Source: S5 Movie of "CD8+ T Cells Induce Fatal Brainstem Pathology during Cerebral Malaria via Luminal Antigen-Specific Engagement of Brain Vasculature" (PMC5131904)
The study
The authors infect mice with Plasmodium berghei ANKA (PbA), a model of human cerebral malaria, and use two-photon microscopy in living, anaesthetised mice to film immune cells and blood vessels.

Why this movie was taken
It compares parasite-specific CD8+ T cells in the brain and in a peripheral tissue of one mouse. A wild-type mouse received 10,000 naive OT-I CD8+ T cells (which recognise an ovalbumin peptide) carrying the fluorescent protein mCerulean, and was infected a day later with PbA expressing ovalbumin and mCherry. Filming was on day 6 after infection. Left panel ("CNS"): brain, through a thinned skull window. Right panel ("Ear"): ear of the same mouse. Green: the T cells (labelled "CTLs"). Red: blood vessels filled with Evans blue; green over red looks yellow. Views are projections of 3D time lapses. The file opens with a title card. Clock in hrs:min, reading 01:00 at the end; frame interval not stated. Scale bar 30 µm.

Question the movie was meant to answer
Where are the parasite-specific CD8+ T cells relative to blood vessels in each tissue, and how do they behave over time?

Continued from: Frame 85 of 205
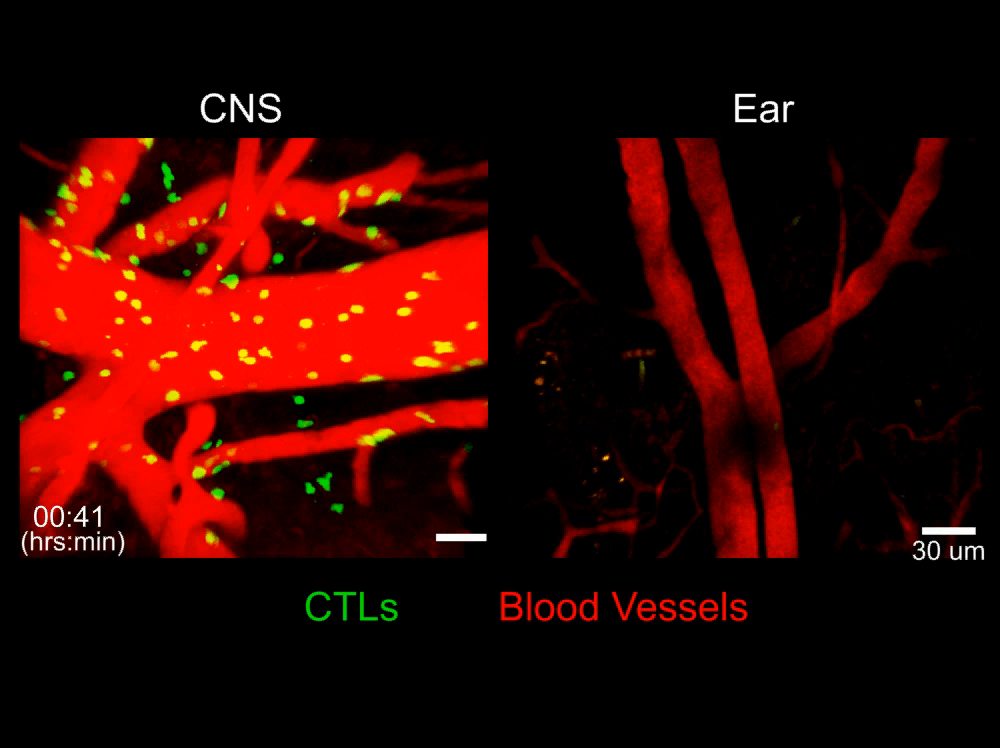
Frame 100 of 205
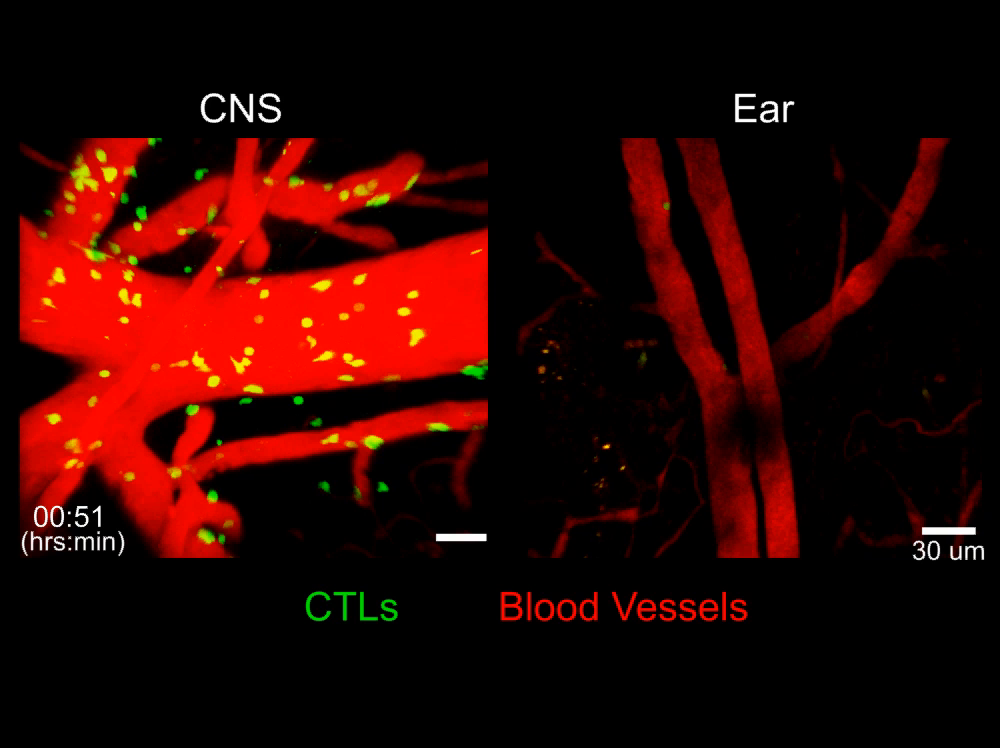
The brain's compact T cells are mostly the arrested ones. Roughly a fifth of the visible cells, many of them rounded and over the trunk, hold their places for the full ten minutes, while irregular, elongated neighbours crawl around them and regroup. Such long, rounded stops fit antigen recognition on endothelium better than patrol does, though firm adhesion alone remains possible. At least two arrested cells dim while their neighbours stay bright, one of them to about half its signal; they may be losing mCerulean or sinking deeper, and these views cannot tell which.

Outside the dye the same split appears. One cell between the trunk and narrow vessel stays fixed within about 1 µm, while the trio beyond it disperses. One of the trio creeps steadily to the small side branch, passes over or under its end, and emerges on the far side in dye-free tissue about 18 µm away, so it is a tissue cell crossing a vessel, not one leaving it. Meanwhile other cells gather where that branch meets the narrow vessel and at least one moves down it. The earlier tissue haze clears within a few minutes, further weakening leakage as its cause.

In the ear, a cell crawls roughly 70 µm along the right trunk at about 9 µm/min and leaves the field. Another then appears on the left trunk, so visitors still do not accumulate.

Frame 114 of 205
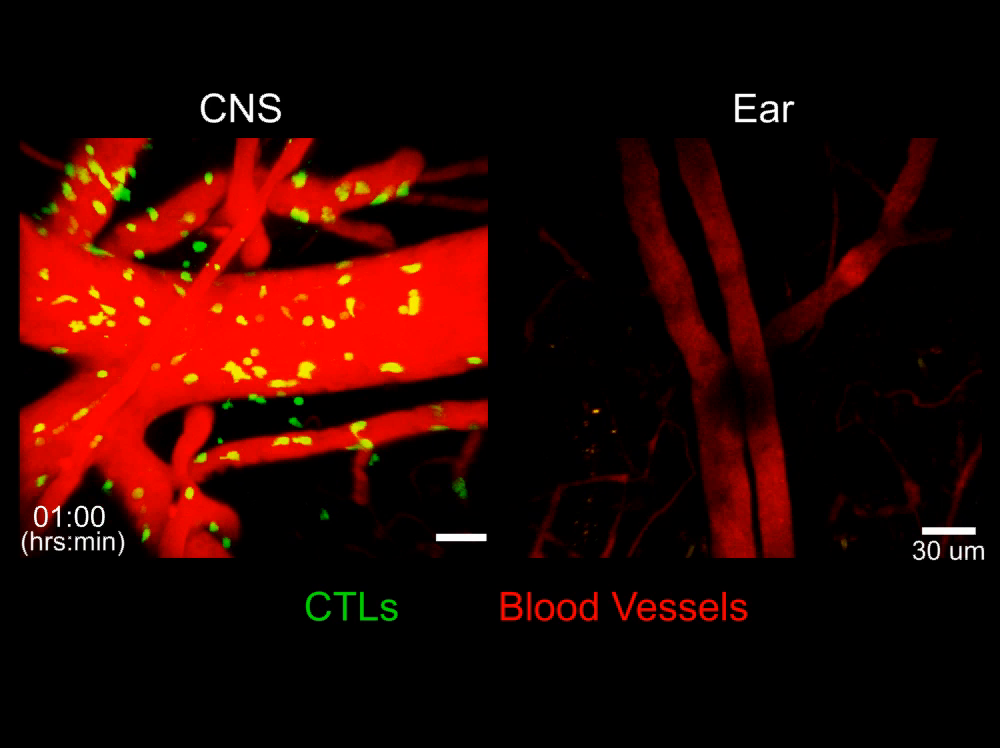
The brain ends the hour still densely occupied by parasite-specific T cells, while the filmed ear vessels hold none. About a fifth of the brain's cells keep their places through these last nine minutes, and at least eight have not moved since 00:41, including rounded cells over the trunk; one of the dimming cells has almost lost its mCerulean signal. Most neighbours regroup: three cells on the trunk away from the confluence draw into a clump, and others crowd near the lower wall. Long stops and short-lived contacts therefore coexist, as expected if crawling cells pause at adhesive or antigen-bearing endothelium.

Outside the dye, about four cells now occupy the gap beside the trunk, one of them stationary throughout. Farther along, a T cell leaves the trunk's lower margin around 00:53, crosses the gap and reaches the narrow vessel by 00:59, so cells travel between neighbouring vessels through dye-free space. Another moves off the narrow vessel about 34 µm in three minutes, but its path follows a dim side vessel, so it is more likely running in or along that vessel than entering tissue. Evans blue still shows no obvious leak, so T cells can occupy these spaces without visible albumin escape.

In the ear, a cell crawls roughly 20 µm at the branch base and another appears farther up it; both are gone by 00:57, supporting brief visits rather than retention.

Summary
Primed OT-I CD8+ T cells reach both organs through the same blood but are retained mainly in the brain. At 00:00, dozens already occupied brain vessels, especially venous confluences, while the ear had almost none. Inflamed brain endothelium probably holds them through ICAM-1, VCAM-1 or cross-presented antigen, though none of these was labelled. In a companion movie of the study, antibodies to LFA-1 and VLA-4 cleared most T cells overlying a brain vessel, which supports integrin adhesion.

From 00:00 to 00:40, some brain T cells stayed arrested, at least one for all 40 minutes, while neighbours crawled at about 7-10 µm/min in various directions, forming and losing clusters. Others occupied dye-free spaces. From 00:11 one cell appeared to leave the narrow vessel for tissue, and from 00:17 another crossed to the trunk's margin. Just after 00:40 the brain view shifted, so cells cannot be followed across that step, but the same mixture persisted to 01:00, with at least eight cells fixed for 19 minutes. Evans blue showed no wide leak, only one faint patch between two vessels that brightened slightly from about 00:17 to 00:40.

In the ear, occasional T cells crawled at about 9-10 µm/min, for example at 00:11-00:21 and 00:36-00:49, then disappeared. None accumulated.

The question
The movie answers the question partly. The organ contrast is clear: parasite-specific T cells persist along brain vessels, arresting and crawling, but only briefly visit the filmed ear vessels (frames 22, 54, 84 and 114). Most brain T cells overlie the dye, while roughly a tenth to a seventh lie clearly beside it in later frames (54, 84 and 114).

The projection cannot say whether an overlapping cell is inside the lumen or on the outer wall, so even the apparent exits are not proven wall crossings. The frames also cannot show whether antigen causes arrest or what harm the cells do. One ear field with fewer, narrower vessels in one mouse limits the comparison.

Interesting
1. Brain T cells favour wide, probably venous trunks, whereas the straight narrow vessel crossing the trunk, perhaps an arteriole, carries few. Venous endothelium may be more adhesive, or slower flow may help; in other work leukocytes, including CD8+ T cells, also arrest in brain venules (PMC4256476). I am moderately sure of the pattern, less of vessel identity. Label arterioles, measure flow and stain ICAM-1 and VCAM-1, counting cells per wall area in 3D.

2. T cells move through dye-free spaces, even between neighbouring vessels, with little or no visible Evans blue leakage. They may enter the perivascular space before, or without, gross barrier failure; crawling here at about 10 µm/min resembles the 8.7 µm/min mean reported for perivascular T cells in this infection (PMC4643016). I am fairly sure they lie beside larger vessels, but unlabelled capillaries or subtle leakage remain possible. Label basement membranes, examine single optical planes and quantify tracer leakage.

3. The ear's slim vessel narrows abruptly from about 16 to 10 µm between 00:05 and 00:06, then widens again at 00:27-00:29, without T cell accumulation. It is probably an arteriole showing vasomotion, so vessel calibre alone may not limit retention, although a T cell later crawls along it, which is less usual for an arteriole. I am fairly sure of the change, not its cause. Measure flow and compare uninfected and differently anaesthetised mice.

